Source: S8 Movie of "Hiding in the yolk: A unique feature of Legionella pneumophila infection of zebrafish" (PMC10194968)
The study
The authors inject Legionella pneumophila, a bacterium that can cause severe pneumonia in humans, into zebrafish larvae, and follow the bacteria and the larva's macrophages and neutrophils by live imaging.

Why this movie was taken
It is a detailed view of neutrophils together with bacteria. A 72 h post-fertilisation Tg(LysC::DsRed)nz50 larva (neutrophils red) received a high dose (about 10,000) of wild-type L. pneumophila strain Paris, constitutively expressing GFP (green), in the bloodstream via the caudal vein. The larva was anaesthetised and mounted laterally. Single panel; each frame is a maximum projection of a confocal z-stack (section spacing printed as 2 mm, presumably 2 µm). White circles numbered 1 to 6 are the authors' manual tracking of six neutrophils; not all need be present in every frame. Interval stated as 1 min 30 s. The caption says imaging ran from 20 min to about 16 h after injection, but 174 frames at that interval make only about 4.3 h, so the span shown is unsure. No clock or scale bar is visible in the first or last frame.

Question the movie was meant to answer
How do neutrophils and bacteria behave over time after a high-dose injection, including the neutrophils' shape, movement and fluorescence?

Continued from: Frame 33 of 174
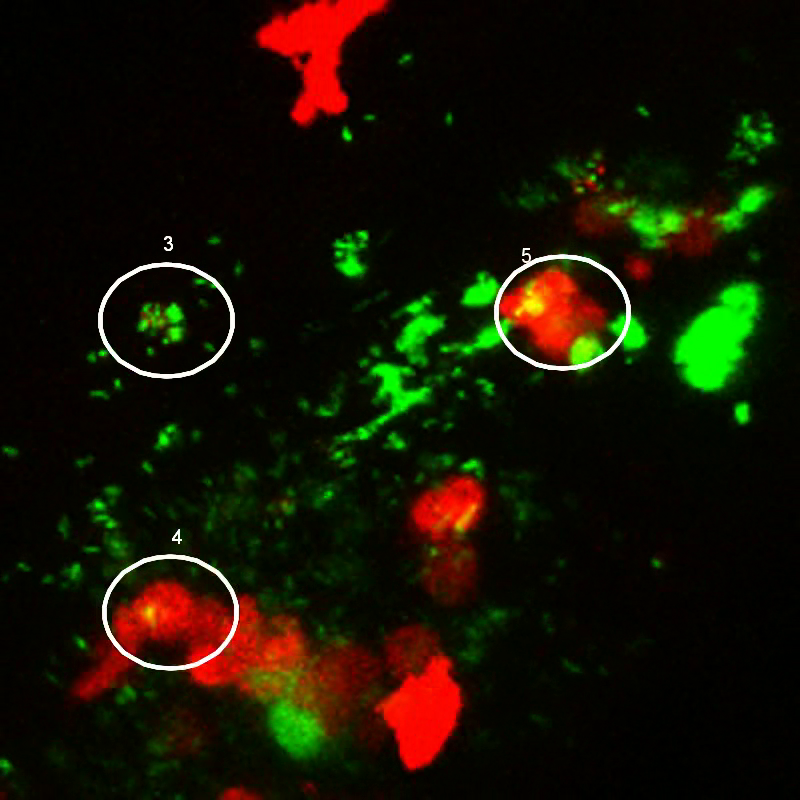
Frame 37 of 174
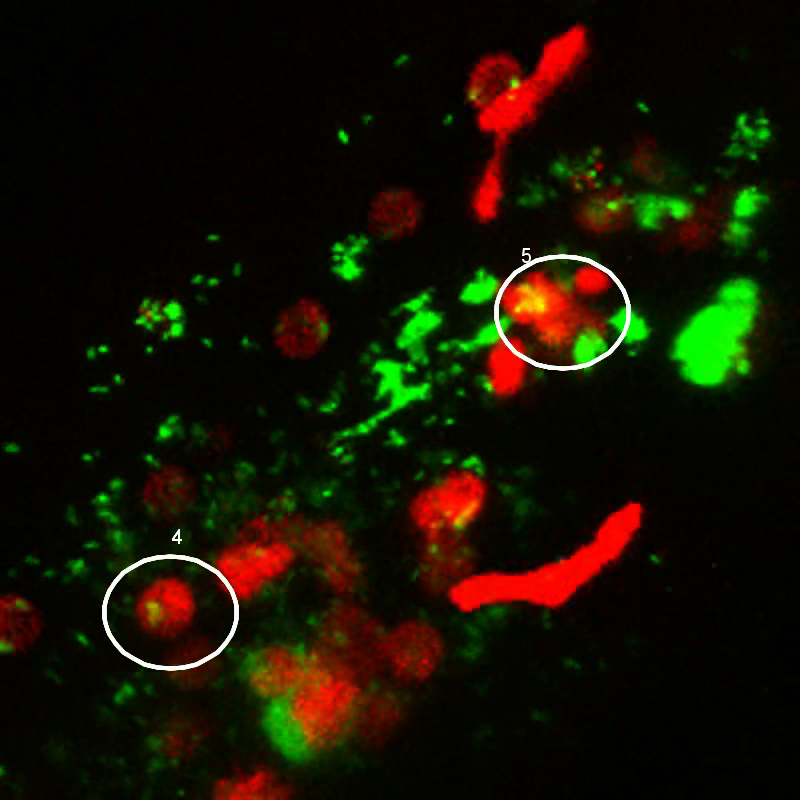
Neutrophil 3's death is now secure: over about 6 min no DsRed returns, and its bacteria and DsRed specks stay clustered where it lysed, not visibly cleared.

Several dim, round DsRed-positive cells appear together within the last interval, one near those remains and some with GFP spots at their edges. They are probably unpolarised neutrophils carried in by blood flow and briefly arrested, since an earlier one near neutrophil 4 lasted a single frame; weakly expressing macrophages or injured cells are alternatives.

Bright neutrophils without obvious cargo still repolarise within one or two intervals. The upper one stretches with a thin trailing process against a dim round cell, and another becomes a long spindle touching the dim cell below the central neutrophil.

Neutrophil 4's visitors separate, leaving it round and intact. Neutrophil 5 now looks divided into separate lobes, from fragmentation or an arriving cell; the small body I called a possible fragment disappears. The main bacterial masses persist.

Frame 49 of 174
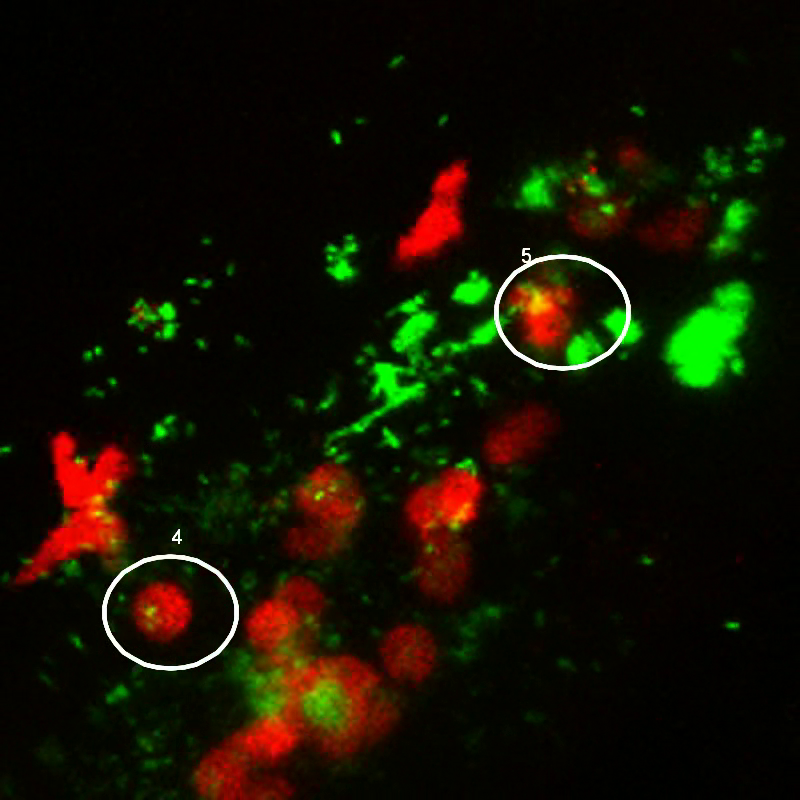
The infection is settling into a slow stand-off: motile neutrophils keep making brief visits, while laden ones stay in place and may be deteriorating. Over about 18 min, one neutrophil touches the edge of the largest bacterial mass and another reaches the central clump; both leave within two intervals and the bacteria remain. Two DsRed-positive cells with bright GFP bodies pass above the clump and are gone one interval later, so laden neutrophils can still travel, by crawling or in the blood.

Neutrophil 5 loses its bright side lobes almost immediately, so they were probably visitors rather than fragments. Its remaining body reaches over the adjoining GFP patch, then that lobe disappears within one interval, taking over a third of the DsRed while the patch stays; what is left becomes smaller and patchier but keeps its bacteria. Contraction, departure of an overlapping cell or partial lysis could each explain this. Neutrophil 4 stays round and intact.

Most dim round cells vanish within about 3 min, favouring passage in blood, but those near the central neutrophil persist and are probably resident, deeper cells.

At the lower mass, neutrophils stay gathered and DsRed comes to surround a diffuse GFP core. They may be enclosing or engulfing bacteria, or overlapping an infected macrophage. Neutrophil 3's remains are still uncleared.

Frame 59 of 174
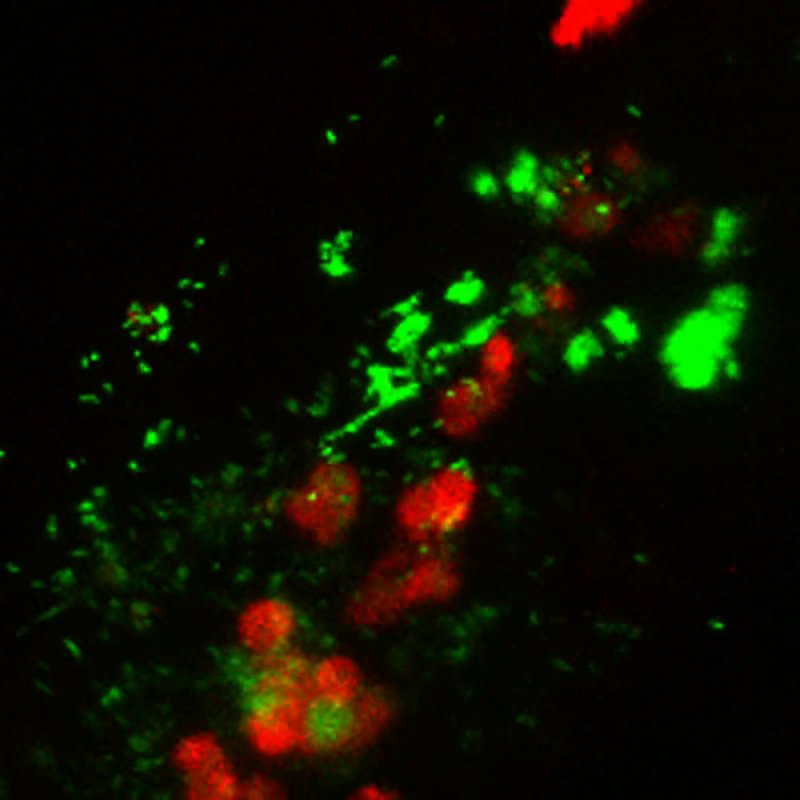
Both remaining tracked neutrophils are lost, so the stand-off is turning against bacteria-laden neutrophils. Neutrophil 4 loses nearly 90% of its DsRed within the first interval, while its GFP specks stay in place and fade only slowly. After its long stationary, rounded phase this fits lysis much better than crawling away with its cargo. Neutrophil 5 gives equally strong evidence: it keeps its DsRed for several more frames, then loses most of it within one interval, leaving diffuse GFP and one small DsRed body. That fits membrane rupture and supports reading its earlier patchiness as injury.

Motile neutrophils are still active. Two converge on the central clump, and others overlap the upper cluster and lower mass, but all withdraw and those bacteria remain. A loose group above the largest mass does vanish as a GFP-containing neutrophil appears nearby, so local uptake is possible. Another neutrophil with GFP spots arrives beside the central clump, rounded, then extends a lobe toward neutrophil 5's remains, so carrying bacteria does not immediately abolish polarity.

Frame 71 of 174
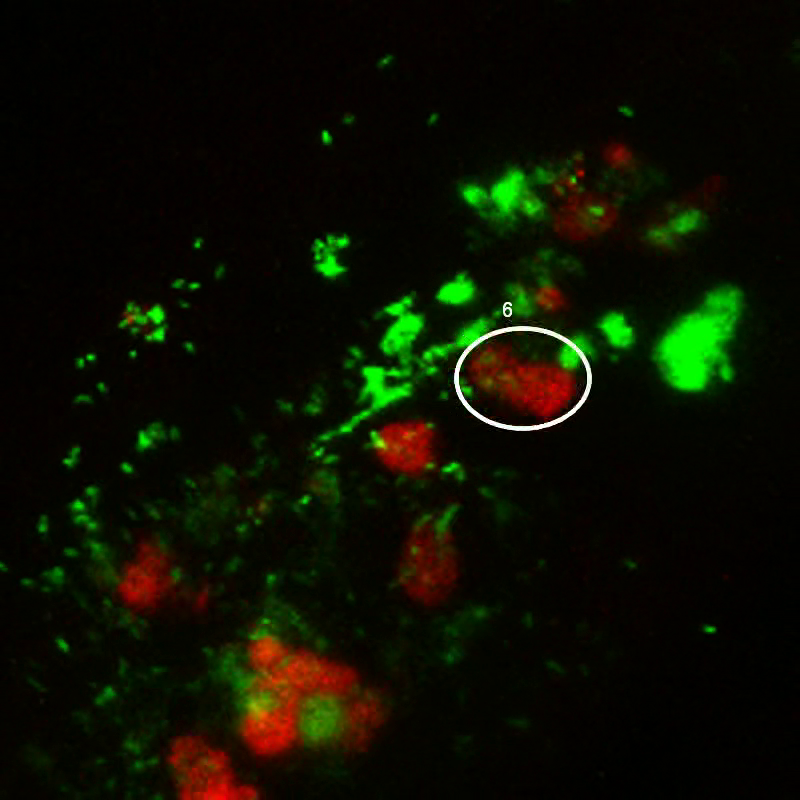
Neutrophils still move between bacterial clumps, but two rounded cells flanking the centre are lost in the same interval, so attrition probably continues. Both keep steady DsRed until near the end of these 18 min; the brighter one then loses over 90% of it within 1.5 min. It had a GFP streak inside it, and a similar streak now lies against its dimmer neighbour, which stays intact. Cargo left behind by lysis would explain this better than rapid crawling, although another motile neutrophil now lies to one side.

Neutrophil 6 is first tracked as a dim cell beside the GFP-containing neutrophil near the central clump. The two then overlap and separate, so which one owns the bacteria is uncertain. The tracked cell rounds up against the bacterial strand, then in the last interval elongates to the next clump. The visible clump shrinks, suggesting the start of engulfment or simple masking.

A bright neutrophil briefly touches the upper cluster and leaves it intact. Nearby, a GFP patch shifts onto a dim DsRed cell, probably through phagocyte movement. The largest mass and the remains of neutrophils 3 and 5 persist.

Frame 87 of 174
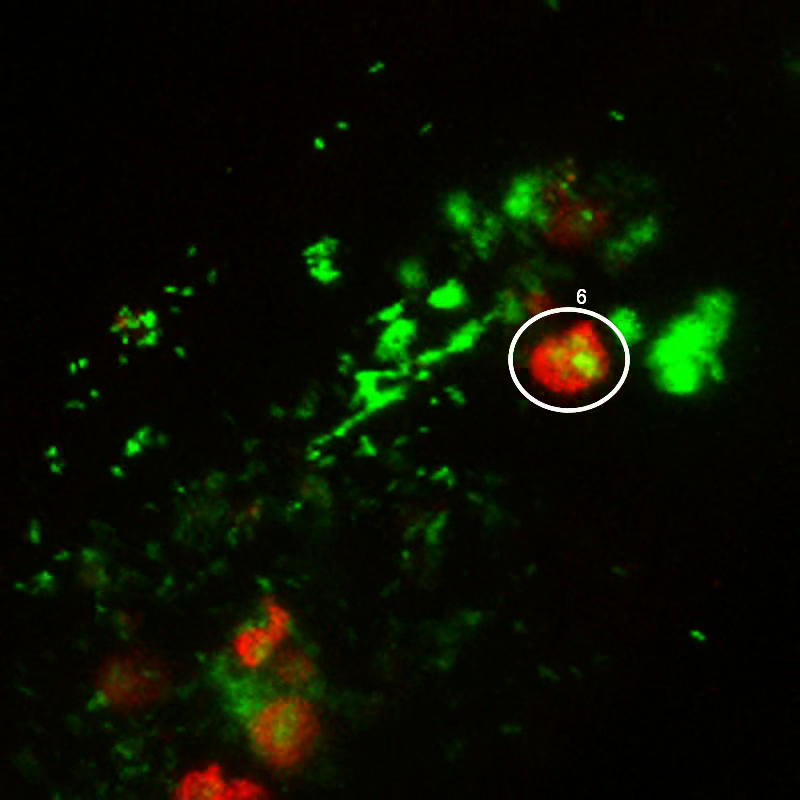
Two neutrophils each take up a discrete bacterial clump, the clearest engulfment so far, and they behave differently afterwards. Beside the lower bacterial field, a crawling neutrophil reaches a small clump, covers it for about 6 min, then moves off; no bacteria remain there, and GFP travels with the cell as it spreads, elongates and turns before fading from view. Uptake therefore does not stop a neutrophil at once.

Neutrophil 6 instead touches its clump and withdraws from it repeatedly, so the earlier shrinkage was masking. About 15 min later GFP lies at its tip, the clump shows outside again for two frames, and a brighter DsRed-positive body then encloses it. The GFP spreads inward in a compact cell, fitting phagosomes drawn in by actin. The jump in brightness may mean that a second neutrophil joined or replaced the dim one. Bacterial survival inside is unknown.

Several round, GFP-filled DsRed-positive cells appear above the central clump for a single frame, probably laden neutrophils carried in blood. Attrition continues: the rounded cell below the strand and the dim cell with the GFP streak vanish within about 4.5 min, just after a bright neutrophil passes over, leaving GFP in place. The DsRed bodies gathered at the lower mass thin out, probably through several losses or departures; one DsRed body now overlaps the round GFP core, suggesting uptake or an overlying neutrophil.

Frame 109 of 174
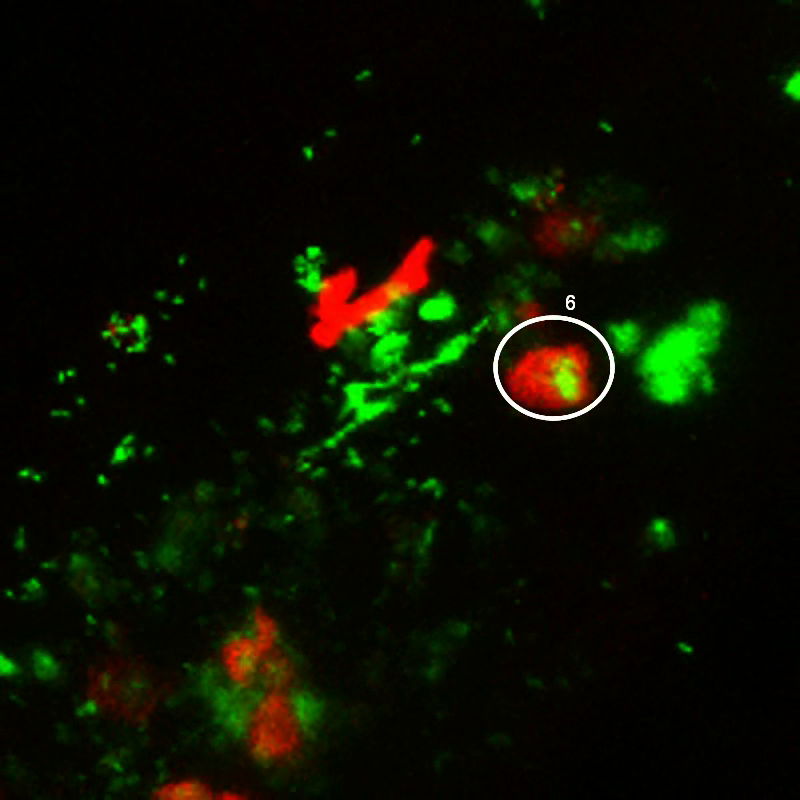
Neutrophil 6 keeps its catch alongside intact cytosol: over about 33 min at the stated interval it stays rounded and nearly stationary, with strong DsRed. Its scattered GFP gathers into one compact patch to one side, probably as phagosomes cluster or fuse. Persisting GFP shows no obvious degradation but not bacterial viability, and neutrophils 1 and 3 looked similarly intact before lysis.

Recruitment continues. Dim DsRed-positive cells appear transiently, a spindle-shaped neutrophil briefly reaches the upper cluster, and later a very bright neutrophil arrives from outside the view, passes that cluster and branches across the central clump. GFP overlaps it slightly, so uptake is unproven.

GFP patches from the upper cluster shift toward the central clump without matching DsRed, probably inside unlabelled macrophages. At the lower mass, the rounded neutrophil narrows and GFP now lies mainly beside it, weakening my suggestion of uptake. The compact mass beside neutrophil 6 remains uncleared.

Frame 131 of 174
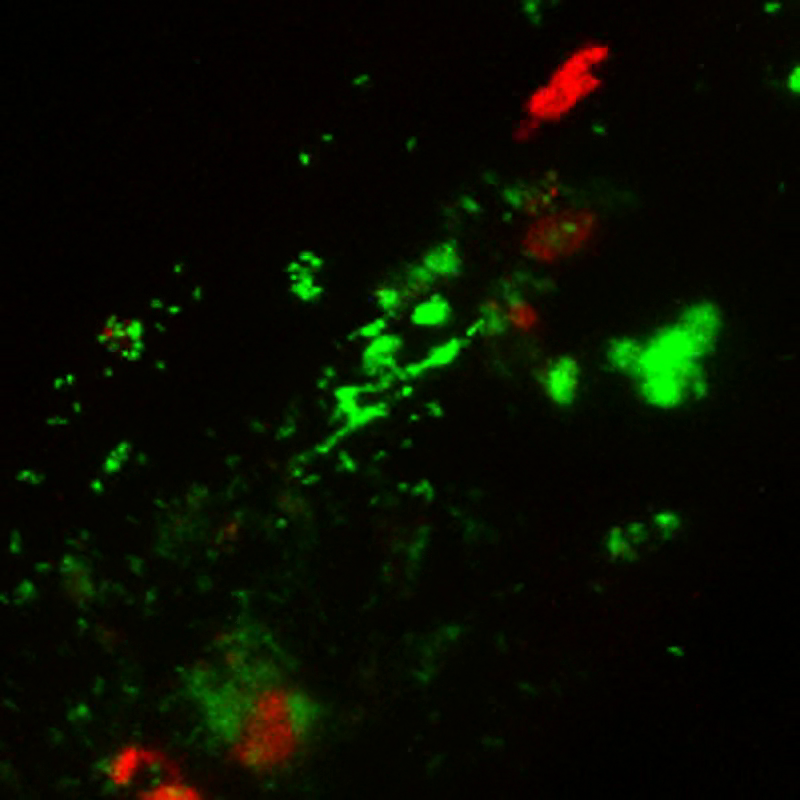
Neutrophil 6 has most likely lysed, completing the clearest sequence here: uptake, rounding, a stationary phase, then loss. Its strong DsRed falls stepwise to almost nothing within about 6 min, slower than the single-interval losses of neutrophils 1 and 3, while its compact GFP patch keeps its brightness through the fall and stays in place for the next 27 min. Leakage through a failing membrane would release soluble DsRed but leave the clustered bacteria; a cell crawling away would probably have carried them. Engulfment therefore did not achieve clearance, although GFP cannot show whether the bacteria survive.

The very bright neutrophil leaves the central clump largely in place. One GFP patch on top of it is missing afterwards, but a diffuse GFP patch without DsRed appears on its far side meanwhile, so a departing macrophage is likelier than neutrophil uptake. The bright cell then crawls to the lower mass, averaging roughly 9 µm/min; later a similar cell stretches into a spindle past the central bacteria and reaches beyond the upper cluster. Neutrophils without obvious cargo thus remain highly motile.

At the lower mass, the lobed upper DsRed bodies vanish after that visit, from lysis or departure, while the rounded neutrophil and GFP persist. New GFP patches without clear DsRed appear near the central clump and below neutrophil 6's remains, perhaps carried by macrophages.

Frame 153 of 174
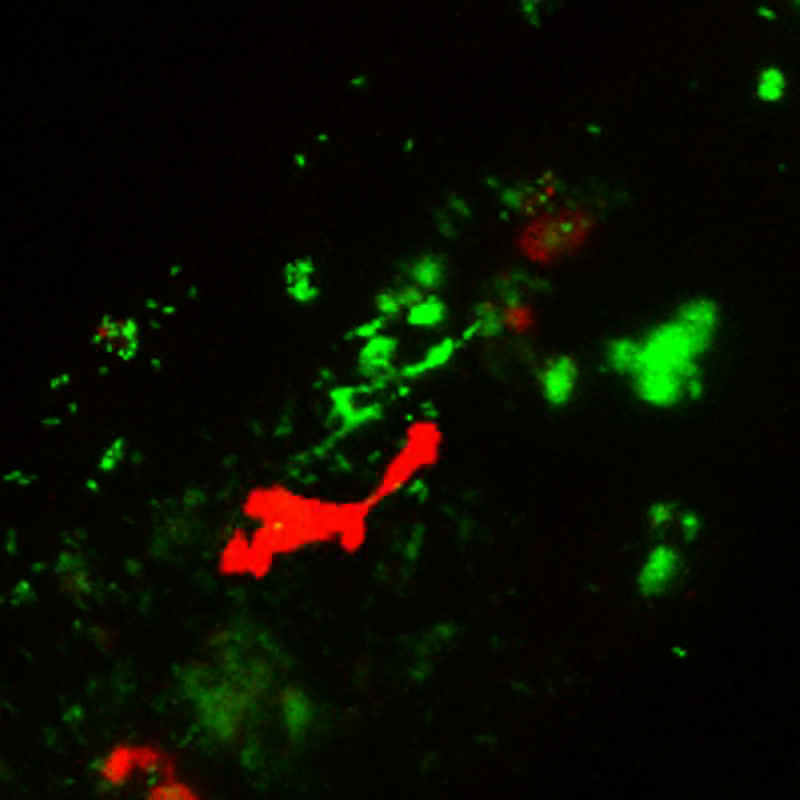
Another stationary neutrophil is lost while a few mobile ones keep searching, so the bacteria now outlast most phagocytes in view. At the lower mass, the rounded neutrophil's DsRed is steady at first, then fades to background over about 7.5 min, while the GFP beside it does not change. Leakage ending in lysis is plausible, as the loss is gradual like neutrophil 6's, but the dimming could also mean that it moved deeper.

One or more bright neutrophils repeatedly repolarise: one branches near the largest mass and briefly overlaps it, another joins the curved cell at the lower edge, and later forms stretch along or between the bacterial clumps, joined by thin bridges that fit a cell body squeezing through tissue. The clumps they touch survive. The GFP spot within the latest cell coincides with a bacterial speck already there, so overlap is likelier than carried cargo. One round DsRed-positive cell full of GFP appears for a single frame, probably a laden neutrophil carried past in blood.

A GFP patch without DsRed arrives below neutrophil 6's remains and stays, probably inside an unlabelled macrophage. The dim, GFP-containing neutrophil below the upper cluster stays round and intact.

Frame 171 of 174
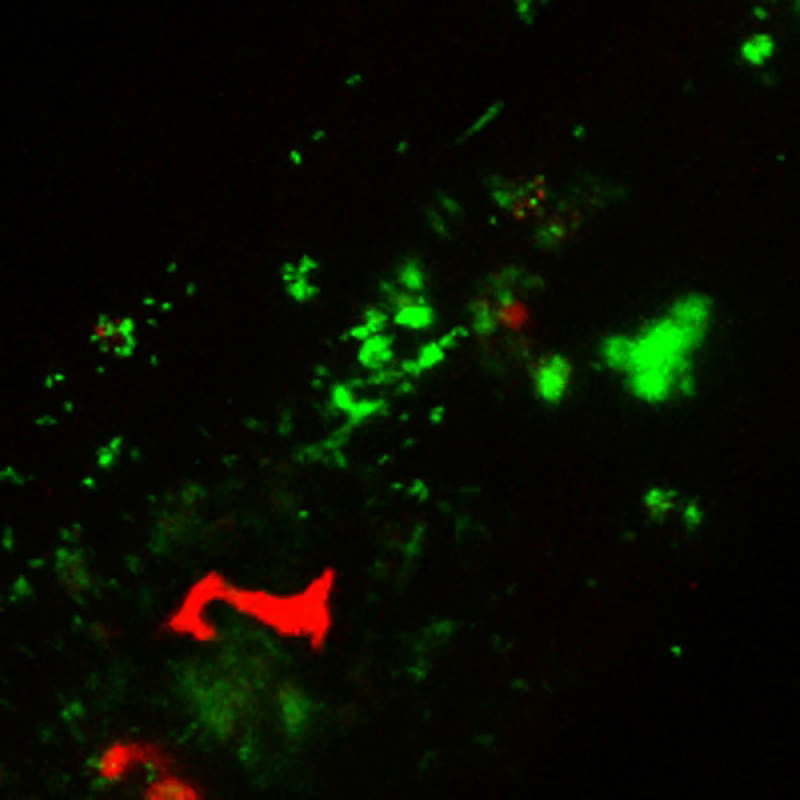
Bacteria-laden neutrophils are still being lost while mobile ones keep probing without clearing. The dim, GFP-containing neutrophil below the upper cluster stays round until late in the interval, then loses its remaining DsRed within a single interval, about 1.5 min. GFP patches and faint DsRed specks stay in its place, which fits another abrupt lysis, though its low signal makes this less certain than neutrophil 3.

The spread bright neutrophil crawls away early, leaving the GFP speck it covered, so that was overlap, not cargo. Later one or more bright neutrophils visit a small clump near neutrophil 3's remains, reach the top of the central clump, stretch along it, then branch beside the lower diffuse mass. The clumps visited remain, with the central strands only slightly rearranged.

A GFP patch without DsRed below the largest mass moves away and leaves view, probably inside a motile macrophage; if it is the recent arrival, its stay was temporary.

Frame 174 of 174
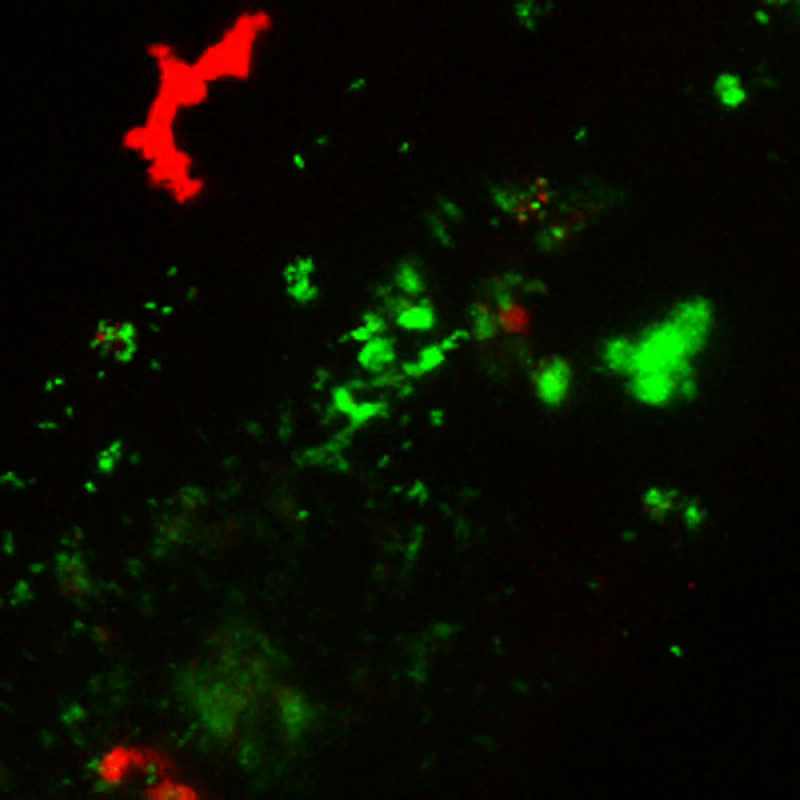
The movie ends with a few highly motile neutrophils still searching among bacteria that have outlasted all six tracked cells. The branched neutrophil leaves the lower diffuse mass within one interval; dim DsRed then appears to one side, and a bright cell with a dim tail follows below the compact bacterial mass at neutrophil 6's site. This is probably one neutrophil crawling through different depths. Its abrupt disappearance leaves no new bacterial cluster or DsRed specks, unlike neutrophil 3, so DsRed loss alone cannot prove lysis, and my less certain deaths should stay tentative.

As that cell vanishes in turn, another neutrophil seen entering at the edge spreads into a long, branched form, possibly two touching cells. It carries no obvious GFP.

A GFP patch without DsRed shifts in the last interval, probably inside an unlabelled macrophage. The main masses and neutrophil 3's remains persist: neutrophils can take up bacteria locally, but laden cells are lost without visible clearance. GFP cannot show whether the bacteria remain viable.

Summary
Neutrophils hunt bacteria by crawling and engulfing them, but here many bacteria-laden cells rounded up, stopped moving and were lost, while GFP-positive bacteria remained. The companion movie of the same larva carries a clock: frames are 1.5 min apart, so this detail covers the first 4.3 h of that recording. At the start, several neutrophils already overlapped GFP and were probably laden. Neutrophil 1 lost its DsRed by 12 min, 2 by about 35, 3 by 48, 4 by about 74 and 5 by 84 min. Each lost most of its signal in a single interval, leaving GFP at its site; lysis is the best explanation, most secure for 1 and 3. Neutrophil 6 enclosed a clump by about 123 min, stayed rounded, then leaked its DsRed over about 6 min by 168 min, leaving a GFP patch. At about 110 to 117 min another neutrophil picked up a clump and crawled on with it. Neutrophils without obvious cargo kept repolarising and touching clumps, which mostly survived. The DsRed-covered area fell by roughly 80%. The compact bacterial masses persisted, while the lower diffuse mass lost about 45% of its GFP, through bacterial loss, movement or depth.

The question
The movie answers most of it. Neutrophils without visible cargo are branched or elongated and highly motile, about 9 µm/min on average in one tracked stretch (frames 16, 33, 114, 174). Many laden ones become rounded and stationary, keep strong DsRed, then lose it abruptly: neutrophil 3 is intact at frame 32 and gone at 33, with bacteria left in its outline. Cargo does not always immobilise: a laden cell crawls (frames 76 to 79), and round laden cells pass for single frames (frame 72). Neutrophil 6 links uptake (frame 83) to loss (frame 113). Death is inferred: there is no death marker, and some disappearances could be movement. GFP does not show viability; human neutrophils kill wild-type Legionella within hours (PMC8262857). In the companion panels, DsRed area also falls about 79% in the wild-type high-dose larva, but does not fall over a similar period at low dose or with high-dose ΔdotA bacteria, where GFP-filled neutrophils persist for hours. This points to a dose- and Dot/Icm-dependent loss, although each panel shows one larva.

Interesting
1. Bacteria and DsRed specks stay clustered where neutrophils 1 and 3 were lost, to frame 174. Residual membrane, phagosomes or released chromatin might hold them. Persistence is nearly certain, the cause a guess. Test with membrane and phagosome reporters and an impermeant DNA dye.

2. Loss takes one interval in neutrophils 1 to 5 but about 6 min in neutrophil 6, and neutrophil 3 rounded reversibly before its loss. The death step may vary in speed, or the slow cases may be leaks that did not burst the cell. The timing is measured; the mechanism is a guess. Test with actin and calcium reporters, a death dye and inflammasome or gasdermin inhibition, comparing wild-type with Dot/Icm-deficient bacteria.

3. Motile neutrophils repeatedly touch large clumps and cell remains without clearing them or forming a lasting swarm, yet one removes a small loose clump completely. Clump size, shielding inside unlabelled macrophages or poor recognition may decide. Contact and the one removal are clear; failed uptake elsewhere is moderately sure because projections hide depth. Test with a macrophage reporter, faster volumetric imaging, and a pH-sensitive bacterial label to detect acidified phagosomes.

